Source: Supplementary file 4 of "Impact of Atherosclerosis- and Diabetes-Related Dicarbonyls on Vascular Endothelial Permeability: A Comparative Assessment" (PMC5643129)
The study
The authors expose cultured human EA.hy926 endothelial cells to the dicarbonyls malondialdehyde, glyoxal or methylglyoxal and compare barrier function, motility of the cortical cytoplasm, cytoskeleton and protein modification.

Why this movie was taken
It is one of four movies (control and three dicarbonyls) used to examine lamellipodial activity. Subconfluent cells on gelatin were kept for 4 h in 250 µM glyoxal in HBSS, then filmed at 37°C with the glyoxal still present. Single panel, phase contrast, 40x objective, no fluorescent marker. The methods state one frame per 20 s for 1 h; this file has 151 frames, which would be about 50 min at that rate, so the exact duration is unsure. No clock or scale bar is visible in the supplied frames.

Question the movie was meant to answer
How do the edges of endothelial cells behave over time in the presence of glyoxal, and do neighbouring cells make contacts?

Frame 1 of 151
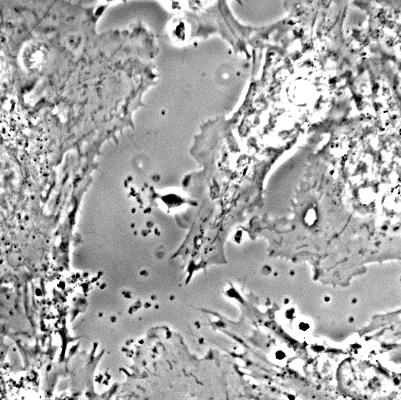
These are EA.hy926 cells, a human endothelial line, with bare gelatin still showing between them. Endothelial cells normally close such spaces with lamellipodia, thin sheets pushed out by branched actin polymerising under the membrane. New adhesions hold a sheet down, while myosin II contraction pulls back what is poorly anchored. Where two sheets meet, VE-cadherin can turn the touch into a junction. Glyoxal modifies arginine and lysine side chains, so it could plausibly disturb actin, adhesions or their regulators; the movie asks whether edges still protrude and join after 4 h of exposure.

At this moment the cells remain spread and attached, with thick, granular, vesicle-rich centres and thin, flat margins. The central cell carries a broad, ruffle-edged sheet facing the large gap and tapers at its other end into pointed processes. The cell across the gap has a toothed margin, probably held at discrete adhesions. In the close-up, a cell-free pocket separates the central cell's smooth, thick flank from its neighbour's thin, irregular sheet. Below the pocket the same sheet already reaches the central cell beside a small dense body, so the two cells touch or overlap there and the pocket is an enclosed hole. This bridge can be lost as well as extended. Small dense bodies may be cell fragments; the one in the gap has a short spike ending on the central cell. One frame cannot tell advancing edges from retracting ones, or show what glyoxal caused.

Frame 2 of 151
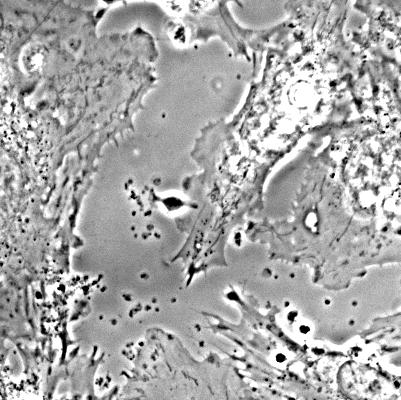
The cell edges are still remodelling after 4 h in glyoxal, though only in small patches, as expected if this interval is about 20 s. The large cell across the gap has a darker, more peaked margin beside the upper cell-free bay, and a small flap lower on its edge has become denser. In phase contrast this suggests locally thicker cytoplasm, probably actin-rich sheet lifting or folding into a ruffle where adhesion is weak. Meanwhile a small dense lobe on the central cell's gap-facing side has become paler, perhaps by flattening or by tilting.

Most boundaries hold position once a slight shift of the whole field is discounted, including the central cell's broad sheet and the toothed margin opposite. The pocket beside the central cell stays open, and no new contact forms. The edges therefore retain local activity, but one step cannot distinguish lasting protrusion from transient ruffling, or show whether glyoxal has slowed it.

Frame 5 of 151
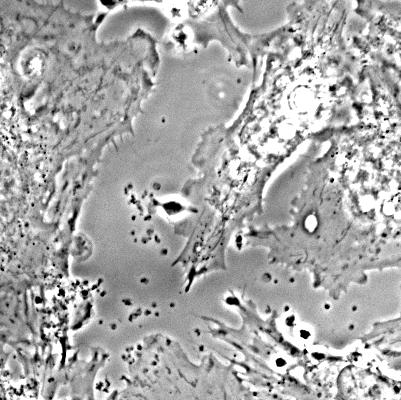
The cells keep reworking their margins, and the cell across the gap now pushes out a rounded bulge. The flap I read earlier as a ruffle has swelled over about a minute, if frames are 20 s apart, into a pale, bright-rimmed lobe with granules inside. This looks more like a bleb than a ruffle: membrane probably came away from the actin cortex, and myosin-driven pressure pushed cytoplasm into it. A rounded lamellipodium lifting off the gelatin is still possible, and retraction behind a newly built cortex would favour a bleb.

The cell beyond the central cell remodels its thin free sheet too: the broad lobe becomes jagged, with one tip modestly further out, suggesting uneven protrusion between adhesions. The central cell's broad sheet largely holds its place.

The pocket beside the central cell remains open, with only small changes in the neighbour's irregular edge and no clear new contact. Activity persists in glyoxal, but blebbing cannot be attributed to it without the control.

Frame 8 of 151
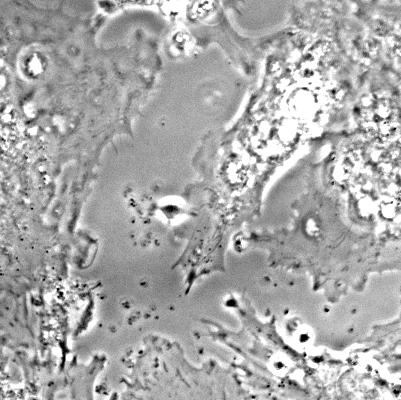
The bulge on the cell across the gap keeps changing: within about a minute, if frames are 20 s apart, its contents first become denser and patchy, then it opens into a longer lobe reaching slightly further over the gelatin, with a thin, dense outer rim. That rim looks like a folded or upturned edge, so I now lean back toward a ruffling, poorly attached lamellipodium and away from the bleb I favoured earlier. Actin is probably still assembling at the membrane while weak adhesion lets the sheet lift and fold, though a bleb rebuilding its cortex remains possible.

Other margins largely hold. The central cell's broad sheet and the jagged lobe beyond it show no clear net advance, and the pocket between them stays open without a new contact. The softer teeth and altered granules across the cells reflect a focus change at the end of this interval, so they do not show adhesion loss or cytoplasmic rearrangement.

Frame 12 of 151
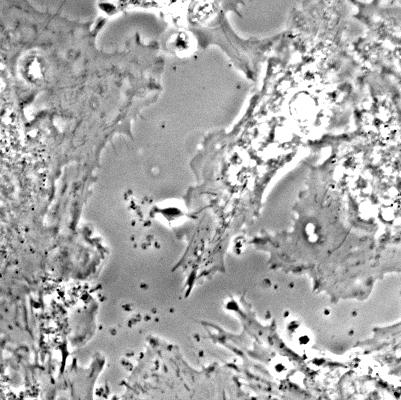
The cell across the gap turns its lobe into a broad sheet, pushing further over the gelatin in roughly 80 s if frames are 20 s apart. The dense rim splits into patchy ridges that sit behind a thin, pale leading edge, as expected when actin keeps assembling at the front while parts of the sheet fold upward and back. This strengthens the ruffling-lamellipodium reading over a bleb. Farther along the same margin, a dense bar fades as a smooth, flat flap opens in its place, probably a ruffle unfolding and spreading; since it changes gradually, refocusing alone does not explain it.

The cell beyond the central cell partly fills the notches between the tips of its free edge, suggesting membrane advancing between slower, anchored points. Its bright vacuole now looks two-lobed, perhaps two vesicles turning relative to each other.

The pocket stays open without a new contact, and the central cell's thick flank hardly moves. Protrusion therefore continues in glyoxal, but unevenly; normal rates need the control.

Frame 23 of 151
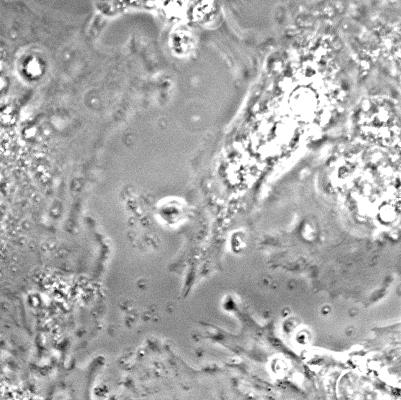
The cells lose a contact in this interval: the neighbour's thin sheet, which had bridged to the central cell below the pocket, thins and lets go. By about frame 18 a pale break lies between its edge and the small dense body on the central cell, and it widens slightly to frame 23, although blur hides fine strands. Tension on a weakly held overlap probably pulled it apart; a detached sheet without a true junction would look the same. The pocket, until now enclosed, begins to open into the gap below.

The central cell also gives ground, its broad gap-facing sheet narrowing toward a thin, jagged border. The neighbour does the reverse along its lower sheet, which advances over the gelatin in roughly 3.7 min, if frames are 20 s apart, then gathers a long, dense ridge along its leading side. Loss and gain therefore occur on one cell.

The cell across the gap keeps advancing, more slowly at its tip than at its upper shoulder. Its patchy ridges merge into a narrow rim just behind the front and a fresh dense patch starts at the shoulder, so protrusion is spreading along the margin. The vacuole alternates between one and two lobes, favouring rotating vesicles over fusion. Strong defocus in this last frame hides the fine teeth, so their disappearance is not retraction.

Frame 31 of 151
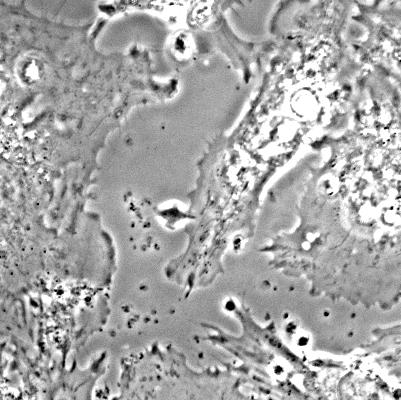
The broken bridge below the pocket becomes unmistakable as focus returns: the neighbour's edge pulls back from the small dense body beside the central cell and sharpens into a dense spike, so the pocket now opens into the gap below. The spike is probably a remaining anchored point left as the sheet between adhesions withdrew. The central cell's once broad gap-facing sheet is now a narrow, jagged border.

Protrusion continues elsewhere over roughly 2.7 min, if frames are 20 s apart. The cell across the gap pushes its lower sheet further out behind a dense rim and opens another active site at its upper corner, where a small patch lengthens into a dense bar, then a hooked, bright-rimmed lobe, probably a fresh actin-driven ruffle. The central cell builds small flaps beside its tapered end, so even that narrow end can spread.

The neighbour's long dense ridge along its lower sheet fades, leaving a flat, scalloped margin as the ruffle flattens or is absorbed. Its bright vacuole resolves into several beads, consistent with clustered vesicles separating. The dense body in the gap shows its spike on the central cell again, as it did at the start. The small density in the pocket does not grow into a sheet.

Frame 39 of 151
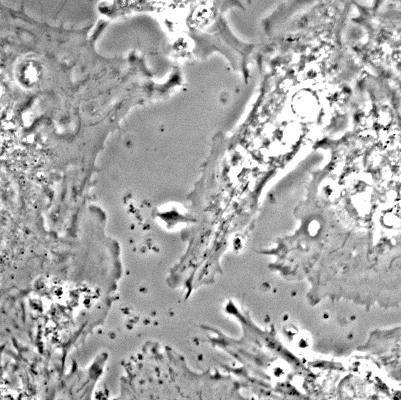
The cell across the gap keeps spreading at a steady pace: its sheet facing the narrow end of the central cell gains another modest strip of gelatin in roughly 2.7 min, if frames are 20 s apart. The dense rim travels outward with the front, so thick, probably actin-rich folding and net advance go together here. A stretch above the sheet that had been still also starts to move out behind its own dense fold. Actin assembly is probably extending up the margin from the first site. The hooked lobe at the upper corner loses its bright rim and draws into a dense, bent ridge that reaches only slightly further, consistent with a ruffle folding back.

The cell beneath the neighbour spreads a wider, thin sheet, while one of the central cell's small flaps by its narrow end becomes denser and starts to draw in.

The neighbour's beads gather into one rounded, bright body; vesicles may have fused, or only overlapped, as the earlier alternation suggested. Its dense spike at the broken bridge persists and a second one sharpens below it, and no sheet regrows between the cells. The pocket stays open to the gap, and the dense body's spike still rests on the central cell.

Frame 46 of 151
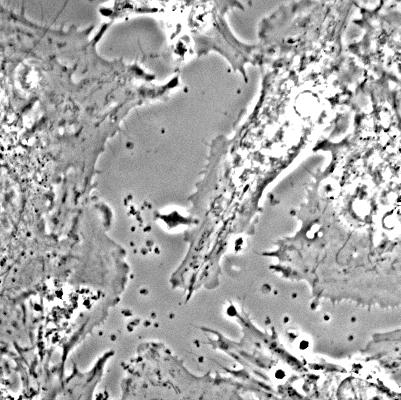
The cell across the gap keeps spreading: its sheet facing the central cell's narrow end gains another modest strip of gelatin in roughly 2.3 min, if frames are 20 s apart. The upper shoulder, which began to move later, advances as well, and a thin, pale margin lies outside its dense band. The rim along the lower sheet breaks into patches while the front still moves. This fits folds riding just behind an edge where actin keeps assembling, and the continued steady gain makes net advance here convincing. Below it, a blunt process sharpens into a long, dense, curved edge, probably a sheet folding upward.

The central cell's narrow end gains on one side and loses on the other: the flap toward the gap shrinks to a dense knob, while the one toward the neighbour grows into a rounded lobe.

The neighbour's bright body is two-lobed again, favouring overlapping vesicles over the fusion I considered. Sharper focus shows two dense spikes at its side of the broken bridge, and a fine strand crossing the pocket's upper part to the central cell's flank, probably a filopodium or retraction fibre. No sheet regrows there, so the pocket stays open. Spreading in glyoxal has not yet replaced the contact that was lost.

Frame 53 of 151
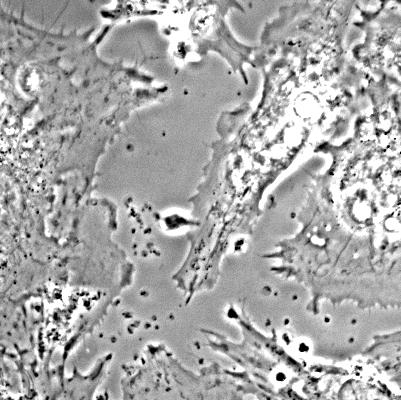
The central cell now opens a new protrusion on its gap-facing flank, where thick cytoplasm had ended in a smooth, inward-curving edge with no sheet. A pale lobe emerges there partway through the interval and becomes a rounded flap with a dense fold along its upper side, all within roughly 2.3 min if frames are 20 s apart. Its thinness and fold suggest a lamellipodium already starting to ruffle, probably after local Rac-driven actin assembly; a bleb is less likely. The bare stretch was therefore quiet, not incapable of spreading.

The cell across the gap shows opposite behaviours along one margin. Its lower sheet and the flap above it gain a little more gelatin, with dense folds near their fronts, while its upper-corner ridge withdraws its tip, as expected where a ruffle fails to adhere.

The neighbour's bright body breaks into several beads again, further evidence for clustered vesicles over fusion. The pocket stays open with no new contact, so protrusive activity in glyoxal has still not bridged these cells.

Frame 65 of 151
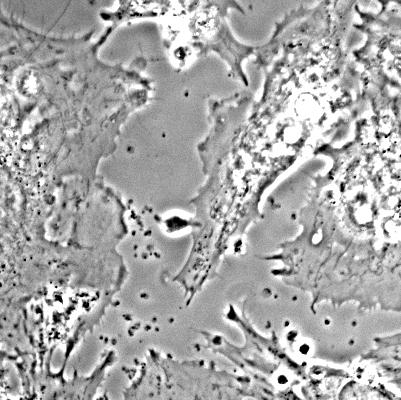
The central cell turns its new flank protrusion into a broad lamellipodium, gaining a clear strip of gelatin in roughly 4 min if frames are 20 s apart. A dense ruffle gathers at the flap's tip midway, then fades as the sheet spreads along the flank and replaces part of the neighbouring toothed edge with a scalloped front. Actin assembly has probably widened sideways from the first site, with enough adhesion for the sheet to flatten.

Other margins give ground. The central cell's small flap beside its narrow end is no longer visible, and a thin sheet near its opposite end draws back to a spiky edge, perhaps retraction fibres at remaining adhesions. The cell across the gap advances its sheet further, yet shortens its upper-corner ridges into rounded lobes and pulls back the flap below.

Gain and loss thus coexist in glyoxal. The large gap narrows locally, but neither it nor the pocket is bridged.

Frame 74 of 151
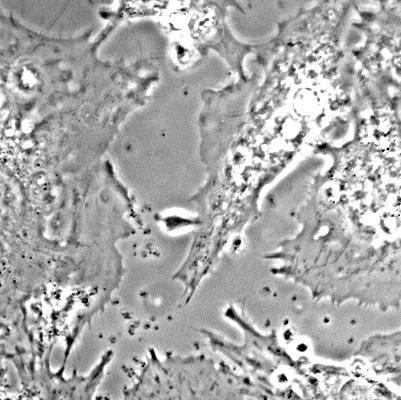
The central cell's flank lamellipodium now spreads mainly toward the cell above, giving the best candidate so far for a new contact. Over roughly 3 min, if frames are 20 s apart, its upper corner advances and fills the notch in its scalloped front, while the most forward point barely moves. Actin assembly has probably shifted to this side as the front evened out. The sheet reaches the upper cell's pointed process, and a bright rim now appears continuous between them beside a small enclosed opening. They may be touching or only overlapping; phase contrast shows no cadherin, and softer focus late in the interval blurs the process.

The cell across the gap pushes its sheet farther, carrying a long dense ridge up to nearby small bodies, so advance persists here. Beneath the neighbour, another thin sheet widens.

The pocket stays open, its thick flank still without a lamellipodium. Cells in glyoxal can therefore still extend toward neighbours, though a stable junction remains unproven.

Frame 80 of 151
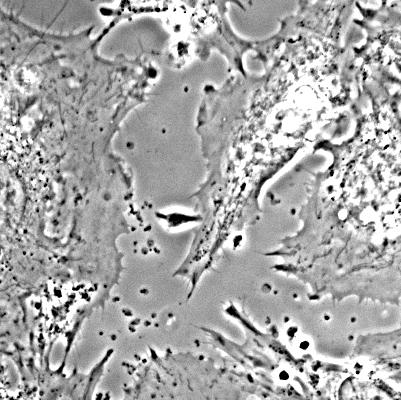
The cells hold their recent contact candidate while their sheets keep ruffling, over roughly 2 min if frames are 20 s apart. The upper cell's process, now sharply pointed, still ends at the central cell's flank lamellipodium, beside the same enclosed opening. This persistence makes a touch more plausible, though overlap without a junction would look similar. Dense folds gather on that sheet's outer corner and front without clear advance, suggesting that actin assembly is now feeding ruffles more than spreading there.

The cell across the gap shifts its active site up its margin. Its long dense ridge fades beside the small bodies, where the front has stopped, but persists higher up, where the edge still advances and a stretch that had been still now starts outward. Since protrusion began near the central cell's narrow end and has reached one new stretch after another, this looks like a lateral protrusion wave, a pattern known from other spreading and motile cells [PMC3914813]. Its upper-corner ridge draws into a compact knob.

In the pocket, the fine strand from the neighbour's edge to the central cell's flank stands out again with an abrupt refocus. It was already visible in earlier sharp frames, so it is not a new contact. The sharper granules are also focus.

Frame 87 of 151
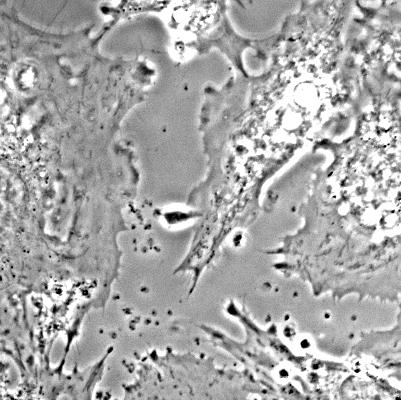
The cell across the gap carries its protrusion further up the margin, to where it faces the middle of the central cell. Over roughly 2.3 min, if frames are 20 s apart, the edge moves outward throughout, first with a sharp, dense ridge along it, then with looser folds behind a thin, pale front that reaches over a small body that had lain on bare gelatin. Lower down, where the front passed earlier, the margin is flat and still. Each stretch therefore seems to switch on, advance and stop in turn, as expected if local actin assembly and branching spread sideways while older parts settle.

The central cell's flank lamellipodium also widens, its lower corner moving down toward the dense body, while another fold forms near its upper corner. So my suggestion that ruffling had largely replaced spreading here was too general. Its candidate contact with the upper cell's process persists.

The cell beneath the neighbour raises a thin sheet toward the neighbour's toothed edge, but the field boundary cuts off any meeting point. The pocket stays open, and defocus makes its fine strand hard to read.

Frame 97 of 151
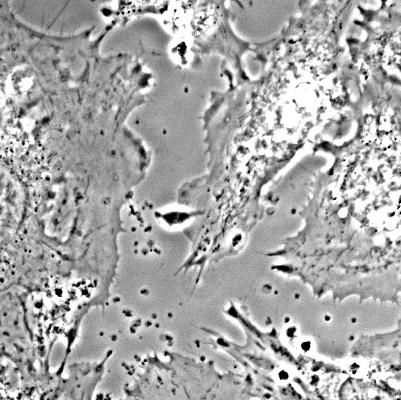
The two cells facing each other across the large gap both push new sheet into it, over roughly 3.3 min if frames are 20 s apart. The cell across the gap advances steadily as its folds tighten into a sharp, dense ridge riding just behind the edge, ending as a broad rounded lobe with a thin, pale front beyond the ridge. The advance starts on still higher parts of the margin while the stretch just below has stopped, so the protrusion wave is still climbing. The ridge marks the parts that are moving, probably where actin is being assembled fastest and the sheet is partly lifted. The central cell grows a rounded flap just above the dense body, probably a fresh lamellipodium, whose growth slows near the end.

At the candidate contact, a thin flap appears beside the upper cell's process late on and becomes a dense fold reaching the central cell's corner. Ruffling where sheets meet or overlap is plausible, but cell ownership and a junction remain unclear.

The central cell's narrow end draws back into fine strands, probably retraction fibres, while a thin sheet on its pocket side begins to surround a small body. The pocket stays open; sharper granules reflect refocusing.

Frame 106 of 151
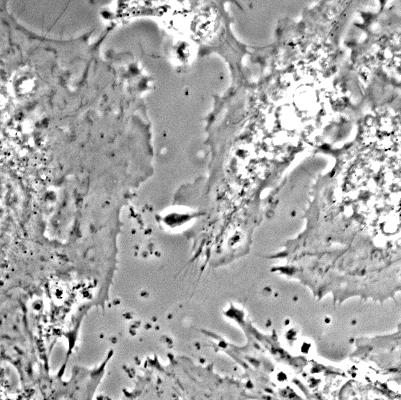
The cell across the gap moves its strongest advance to the upper part of the lobe over roughly 3 min, if frames are 20 s apart. Its thin front first gives way to a sharp, dense ridge at the very edge. The lobe's middle gains modestly, while the notch above it fills quickly and becomes part of a broader sheet. As the middle comes to rest, the ridge there thins and breaks up, as expected when actin assembly slackens and the folded rim flattens or is drawn in, while the fold remains higher up where the edge still moves.

At the candidate contact, the dense fold disappears early and the upper and central cells share a smooth, inward-curving margin. The enclosed opening also grows paler, perhaps because a thin sheet covers it, though softer focus contributes. A tensioned bridge is plausible; a cadherin junction remains unproven.

The central cell spreads its pocket-side sheet around the small body, while its narrow end draws back farther, leaving fine strands, probably retraction fibres. Its flap above the dense body gains only slightly. The pocket stays open.

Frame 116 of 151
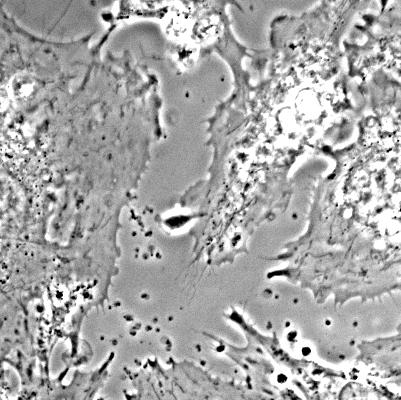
The central cell finally protrudes into the pocket from its thick flank: a thin, uneven sheet spreads toward the neighbour. Over roughly 3.3 min, if frames are 20 s apart, the bright, steep edge shortens from its lower end as flat cytoplasm takes its place, consistent with local actin assembly and new adhesion. The pocket narrows but remains open. The neighbour answers with no sheet; the lower of the two dense fingers left where its bridge once let go lengthens only slightly.

The cell across the gap passes its advance on to the upper margin, which moves out behind a thickening dense ridge that ends near a small body on the gelatin. The broad lobe below, having peaked, loses its ridge and draws back into a toothed slope. Advance behind a fold, then rest and partial retraction between adhesions, is thus repeated at each stretch the wave has passed.

The central cell's gap-facing flap also recedes slightly, and its pocket-side sheet near the narrow end becomes spiky, probably as membrane retracts between adhesions. Its smooth bridge with the upper cell persists, without proving a junction.

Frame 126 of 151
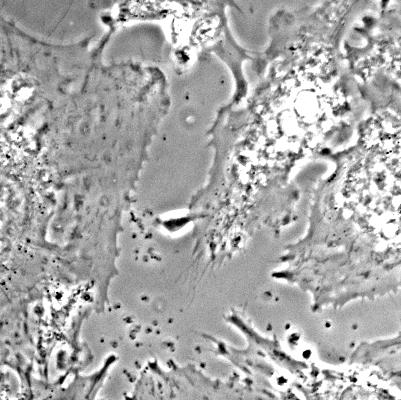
The central cell drives its pocket-side sheet onward, covering much of the remaining gelatin toward the neighbour in about 3.3 min, if frames are 20 s apart. Dense folds form and shift along its front as it fills the pocket's lower part and reaches the small body lying there. More dense specks then collect at the edge, either debris caught by the sheet or small ruffles. Local actin assembly thus still outpaces retraction here, but a narrow channel remains and the neighbour contributes little, its finger-like process shortening.

Elsewhere the central cell loses ground: its flap above the dense body withdraws, and its spiky sheet near the narrow end recedes, leaving fine strands. At its bridge with the upper cell, a dense bar appears, probably folded sheet; the join persists without proving a junction.

The cell across the gap flattens its long dense ridge into a broader rounded upper corner that gains a little ground, while its edge just below draws back into teeth, again pairing spreading with local retraction.

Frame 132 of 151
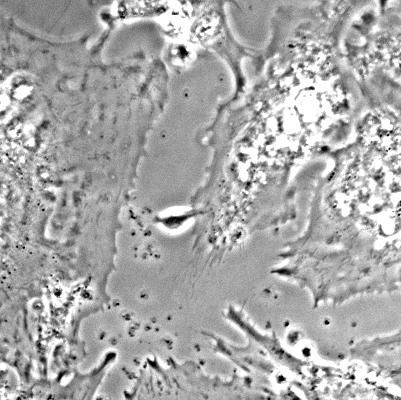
The central cell's drive into the pocket stalls over roughly 2 min, if frames are 20 s apart. Its sheet holds or slightly gives back ground along the narrow channel, while the dense clump near its lower front breaks into a row of smaller patches. Actin assembly is probably now balanced by retrograde flow and folding. The neighbour sends out no matching sheet, so the channel stays open; my statement that assembly still outpaces retraction no longer holds here.

The cell across the gap loses the dense folds at its rounded upper corner, leaving a smoother, paler sheet at about the same limit, as expected when a ruffle settles or is absorbed. Lower down, its margin draws back slightly into a shallow curve.

The bridge to the upper cell persists and its dense bar thins, probably as folded membrane unfolds. The strands at the narrow end look fainter, though changing focus may contribute. Activity continues in glyoxal, but with little net closure.

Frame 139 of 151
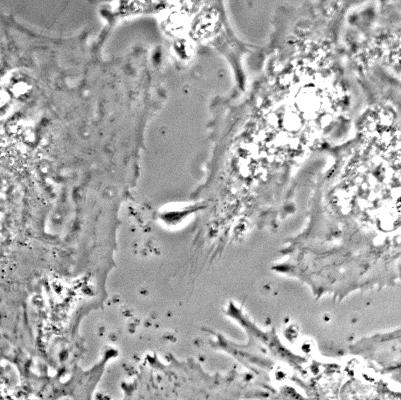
The junction candidate weakens over roughly 2.3 min, if frames are 20 s apart. The smooth margin joining the central cell to the upper cell's process develops a notch, leaving a sharply pointed process above a separate, lobed corner of the central cell's sheet. Their folded sheets probably slid or pulled apart, although a touch near the tip may remain. I gave the smooth bridge too much weight as a tensioned connection; reversible overlap now looks at least as likely.

The cell across the gap builds dense folds again at its upper corner, then gathers some into a compact knob as its front becomes uneven without net gain. Actin-driven ruffling had paused there, not ended.

In the pocket, the central cell's sheet remains stalled: its row of dense patches reduces mainly to one spot, probably folded membrane or caught debris, and the channel stays open. Fine strands at its narrow end are clear again, so their earlier fading was largely focus.

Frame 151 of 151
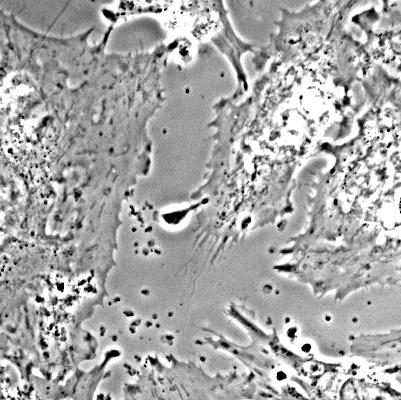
The cell across the gap makes the clearest late advance, over about 4 min if frames are 20 s apart. Midway along its margin, on a stretch that had stopped and partly withdrawn, a small bulge widens into a flap and a dense fold gathers along it. Actin assembly has probably been renewed there, so the site was not exhausted by its first protrusion. Its upper-corner knob also lengthens into a dense bar that now appears to meet the upper cell's rounded body: a new contact candidate, though overlap is equally possible.

The upper cell's process still ends beside the central cell's lobed corner without pulling farther away, so my separation reading was too strong; neither a junction nor a break is shown. The pocket remains open, with small scallops along the neighbour's edge but no matching sheet. Crisper teeth, granules and cytoplasmic threads mainly reflect refocusing.

Across this movie, cells in glyoxal protrude, ruffle and retract; they lose one early contact, gain candidate contacts elsewhere, and narrow the large gap without closing it. Whether glyoxal slows this needs comparison with many control cells.

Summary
Endothelial cells close gaps by pushing out actin-driven lamellipodia. Sheets that adhere persist; poorly held ones fold or withdraw. Molecular steps are inferred, since only phase contrast is shown. Times assume 20 s per frame.

At the start the neighbour's sheet bridged to the central cell below the pocket; by 6 to 10 min this bridge broke, and the central cell's broad gap-facing sheet shrank. Meanwhile the cell across the gap began a protrusion wave near the central cell's narrow end. Over about 35 min one stretch of margin after another switched on, advanced, then stopped or partly withdrew, until the upper corner was reached at 35 to 40 min. A smooth flank of the central cell opened a lamellipodium at about 16 min (frames 47–65), which by 24 min reached the upper cell's process, forming a possible contact that changed shape until the end. From about 27 min the narrow end drew back into fine strands. From 35 to 42 min the central cell spread into the pocket, then stalled. By 50 min the large gap was a quarter to a half narrower between the facing margins, wider around the retracted end, and still open.

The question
The movie answers this partly. In glyoxal, edges keep protruding, ruffling and retracting, often side by side on one cell. Contacts are both lost and possibly gained: the bridge below the pocket broke at about frames 16–24 and did not regrow as a sheet; the central cell's sheet meets or overlaps the upper cell's process from frame 74, becoming notched at 139; and the cell across the gap may touch the upper cell's body at 151. None is proven to be a junction. The pocket narrowed (112–126) without closing. Focus changes, especially at frame 23, hide fine edges. In the study's control movie, edges also ruffle, grow short-lived flaps and withdraw, so these behaviours are not special to glyoxal. One field per condition cannot show whether glyoxal changes rate or persistence.

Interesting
First, the cell across the gap protruded as a lateral wave. The start of advance moved up the margin at nearly constant speed, covering about a third of the field's height in 35 min (frames 2–107), and a dense fold rode just behind the edge while it advanced, mostly fading when it stopped. The pattern is well supported. Lateral waves are known in other spreading cells, and self-amplifying filament branching that spreads sideways, with delayed inhibition, is one modelled cause [PMC3914813]; here the mechanism is a guess. LifeAct and Rac reporters, with mild Arp2/3 or PI3K inhibition, in control and glyoxal, would test it.

Second, the central cell's narrow end withdrew while its flank and pocket side spread (65–126). The cell may be repolarising, with tension or limited membrane linking loss and gain. The retraction is certain, the coupling weakly supported. Local Rac photoactivation or ROCK inhibition, tracking both ends, would test it.

Third, the neighbour lost its bridge early and never sent a new sheet back, although its lower margin spread and the central cell later entered the pocket alone (12–151). Contact repulsion, poor local adhesion, or tension could explain this; confidence is low with one example. Imaging many facing pairs with membrane and VE-cadherin labels, with and without glyoxal and on fresh or glyoxal-treated gelatin, would separate these.

